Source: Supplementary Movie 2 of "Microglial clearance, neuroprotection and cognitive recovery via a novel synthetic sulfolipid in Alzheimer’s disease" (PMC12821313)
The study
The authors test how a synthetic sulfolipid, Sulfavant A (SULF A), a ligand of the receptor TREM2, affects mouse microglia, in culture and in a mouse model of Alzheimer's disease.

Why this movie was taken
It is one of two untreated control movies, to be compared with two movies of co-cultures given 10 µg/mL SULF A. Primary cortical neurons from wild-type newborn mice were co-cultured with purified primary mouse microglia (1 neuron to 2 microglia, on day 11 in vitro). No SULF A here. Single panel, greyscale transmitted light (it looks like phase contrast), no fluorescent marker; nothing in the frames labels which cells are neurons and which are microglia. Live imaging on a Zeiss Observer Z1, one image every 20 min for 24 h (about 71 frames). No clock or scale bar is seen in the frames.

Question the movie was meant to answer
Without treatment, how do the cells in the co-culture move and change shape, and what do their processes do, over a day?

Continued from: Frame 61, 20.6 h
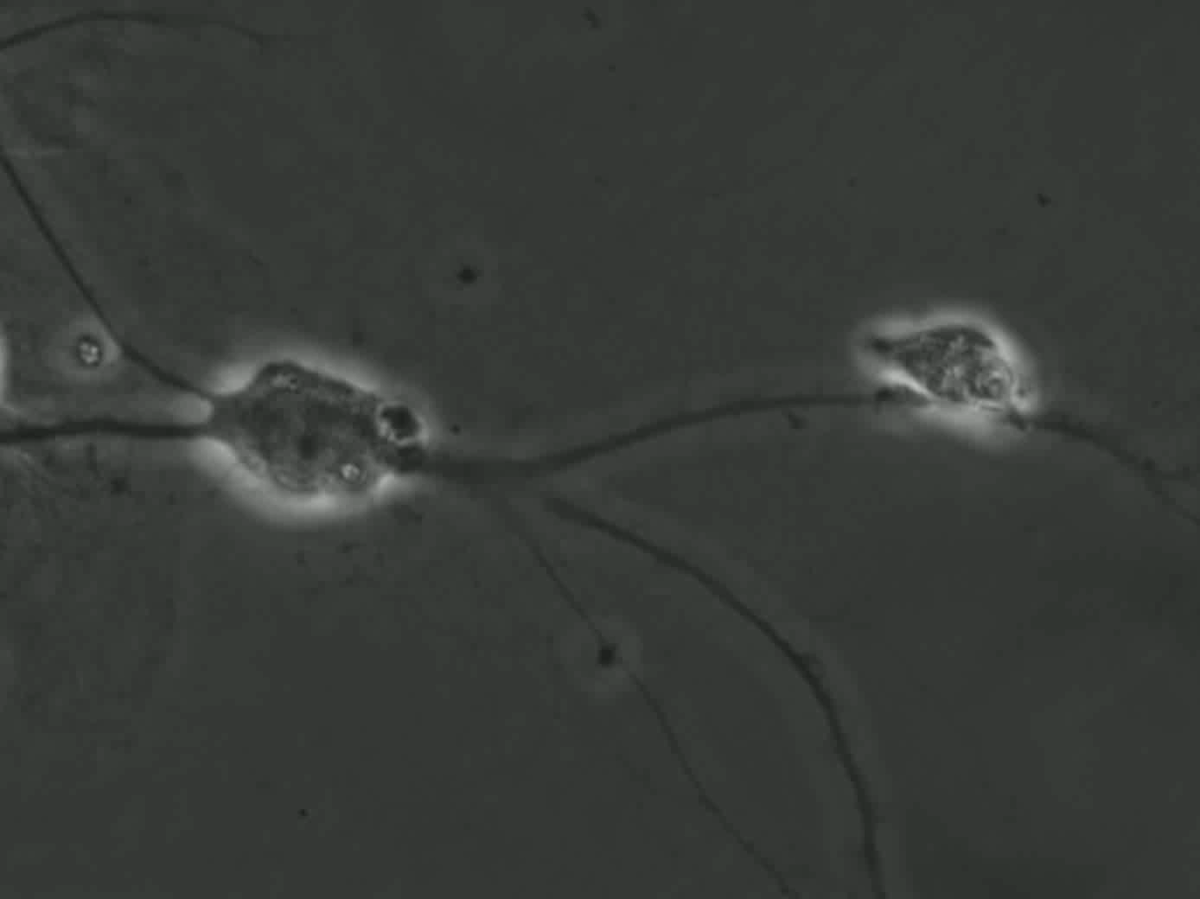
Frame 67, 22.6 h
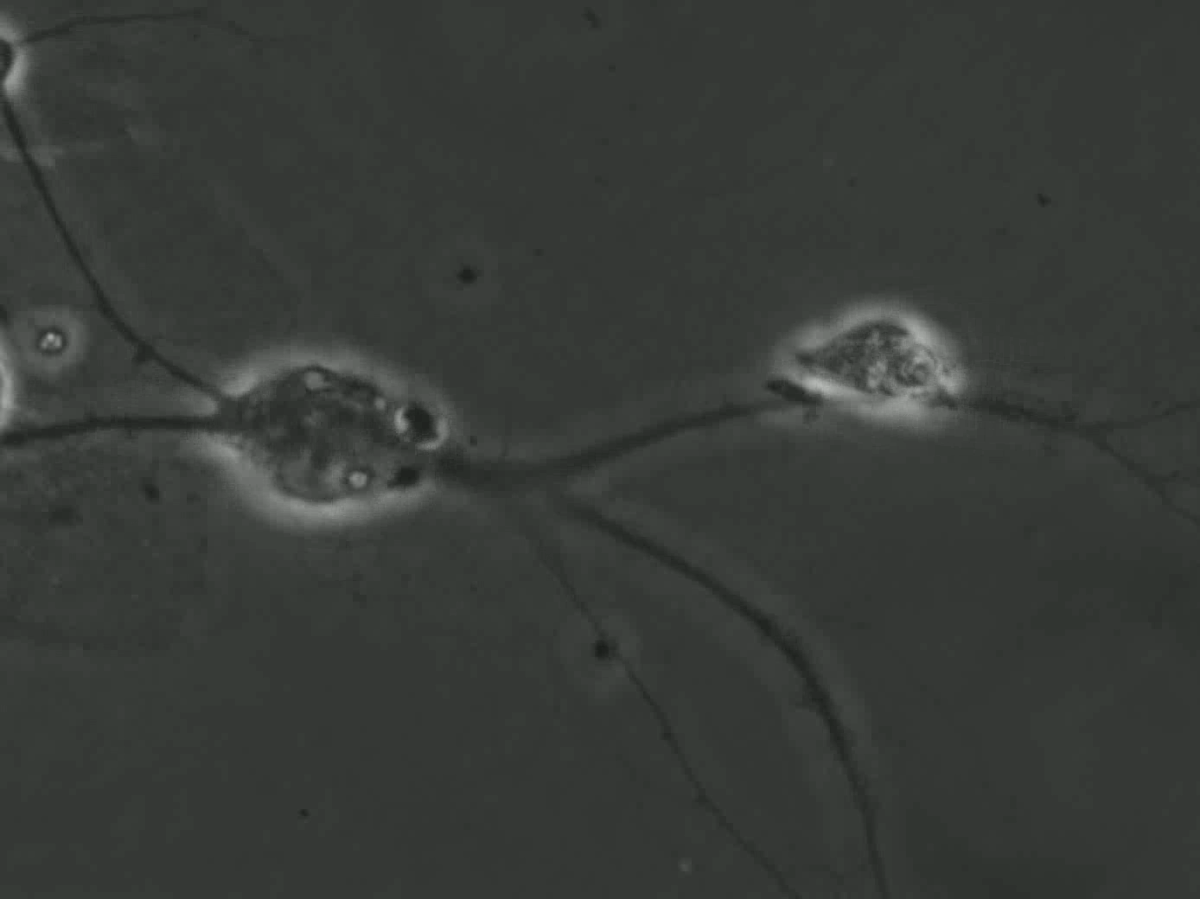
The tapered cell keeps crawling along the strand toward the central cell, about half its length, fastest until 21.6 h and then slowing. The dark rod travels with it at its front: it lies along the strand, turns across it at 21.9 h, then points forward again by 22.6 h at about its earlier length. This is pivoting rather than growth, so a body pushed or carried by the cell fits at least as well as a ruffling lamella. The strand remains intact behind the cell, supporting its use as a track; a fine side branch becomes clearer there as the cell moves off.

The central cell slips back from the spread cell by about a tenth of its width, so its stall has become a slight retreat. Its trunk bows, as expected if leading tension has eased, while the curved trailing branch goes on darkening. A small, bright-rimmed body enters where the trunk meets the arched process from 21.3 h. It may be a neighbouring cell, so the arched process could be its neurite, or the trunk's returning fork with material on it.

The released particle leaves the trunk, again without visible uptake.

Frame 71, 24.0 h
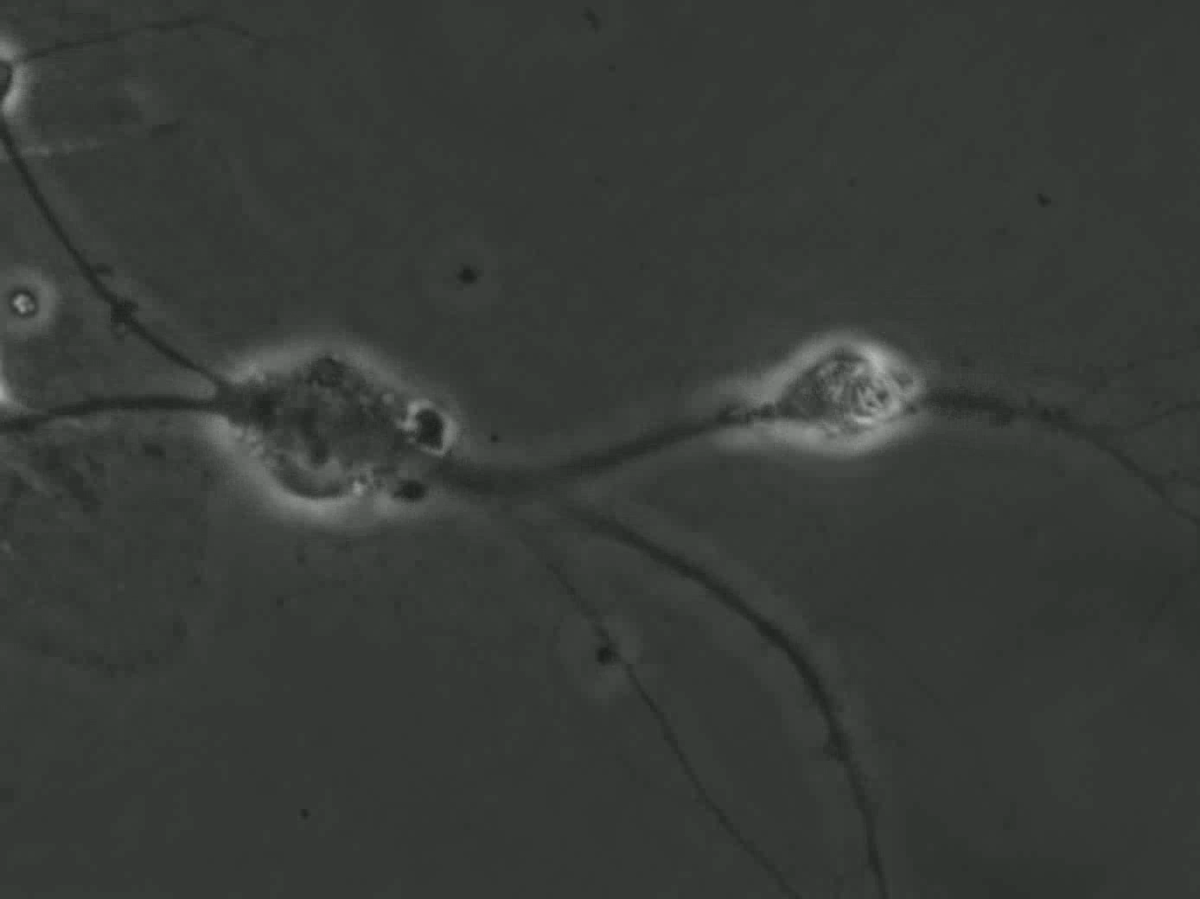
The tapered cell keeps moving along the strand toward the central cell, by about a third of its length, at a pace similar to the previous two hours taken together. The dark rod at its front lines up with the strand by 23.3 h. Between 23.7 and 24.0 h the cell's narrow end swings down to meet it, giving a nearly continuous spindle, probably through fresh adhesions and contraction. The strand behind thickens and looks knobbly, perhaps as the cell's trailing tail. A bipolar cell moving its body within its own processes is now an alternative to track-following.

The central cell stays almost in place as its rim becomes more ragged. A bright inclusion shrinks, fitting vesicle remodelling or a focus change. The trunk shortens and straightens while its knob moves outward and enlarges, so tension partly recovers.

This untreated baseline therefore shows intermittent cell-body movement and persistent main processes with labile twigs. Sustained engulfment was never visible, and the cell identities remain unproven.

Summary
This untreated culture couples stable main processes to mobile cell bodies. The central cell, probably a neuron, first pruned fine twigs (0–1 h). Its body then moved nearly half a width toward the tapered cell (to 4.4 h) while a dark swelling came in along that side's process, and it extended a process around a thin, spread cell, perhaps an astrocyte (about 3–6 h). The body then reversed and travelled about one and a half widths toward the spread cell, mostly from 8 to 17 h and fastest from 9 to 12 h. Distal shafts stayed largely anchored behind while near parts lengthened, as expected if actomyosin contraction moves the body against adhered, probably microtubule-supported processes. From 19 to 24 h the body stalled and slipped back slightly, while two trailing processes thickened.

The microglial candidates behaved differently. The rounded cell moved in and out of view, with brief reversible lumpy episodes (9.9 and 12.0 h). The tapered cell mostly turned in place until about 16 h, then advanced in bursts along a strand toward the central cell, chiefly from 19 h to the end, and ended as a spindle. Debris settled on processes and came free again, with no clear engulfment.

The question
The movie answers this partly. Without SULF A, cell bodies move intermittently: the central body shifts between 8.2, 11.7 and 17.1 h, and the tapered cell mainly between 19.2 and 24.0 h. Main processes persist while bending, straightening, lengthening and changing calibre. Twigs turn over within hours; one appeared by 16.5 h and was gone by 17.5 h. Shapes alternate between compact, wedge-like and spindle forms. The second untreated movie agrees in one respect: a star-shaped cell's body also shifts by about its own width while its main processes stay extended. The movie cannot assign these behaviours to neurons or microglia, because nothing is labelled, nor establish stable contact between them. Single fields with few cells are a thin baseline, and any SULF A effect needs counts across fields.

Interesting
1. The trailing processes change calibre in opposite directions. The curved branch is barely visible at 8.2 h, darkens several-fold after 18.5 h and is thick at the end, and the strand toward the tapered cell thickens too, while the beaded lower process thins. The cell may be redistributing cytoplasm and microtubules between competing processes. I am fairly sure of the change, though focus contributes, and unsure of the cause. Membrane and tubulin reporters would test it.

2. The central body moves through its own anchored arbor, after a process has grown out on that side and with the probable nucleus toward the front. Migrating neurons elsewhere alternate leading-process extension with translocation of the body (PMC7490296), so this could be somal translocation, or the cell could be a migrating glial cell. The movement is clear; the identity is not. Staining the same cell afterwards for MAP2, IBA1, GFAP and NG2 would identify it, and blebbistatin would test myosin dependence.

3. The tapered cell moves along a strand toward the central cell. It may be a microglial cell using a neurite as a track, or a bipolar cell moving within its own process. A dark rod pivots on the same strand, first behind the cell (12–16 h) and then in front (from 17 h), at nearly constant length; it is more likely a tethered fragment than a protrusion, but whether the cell carries it is open. My confidence is moderate for directed movement and low for the mechanism. Labelled microglia, a membrane dye and laser cutting of the strand would separate these.

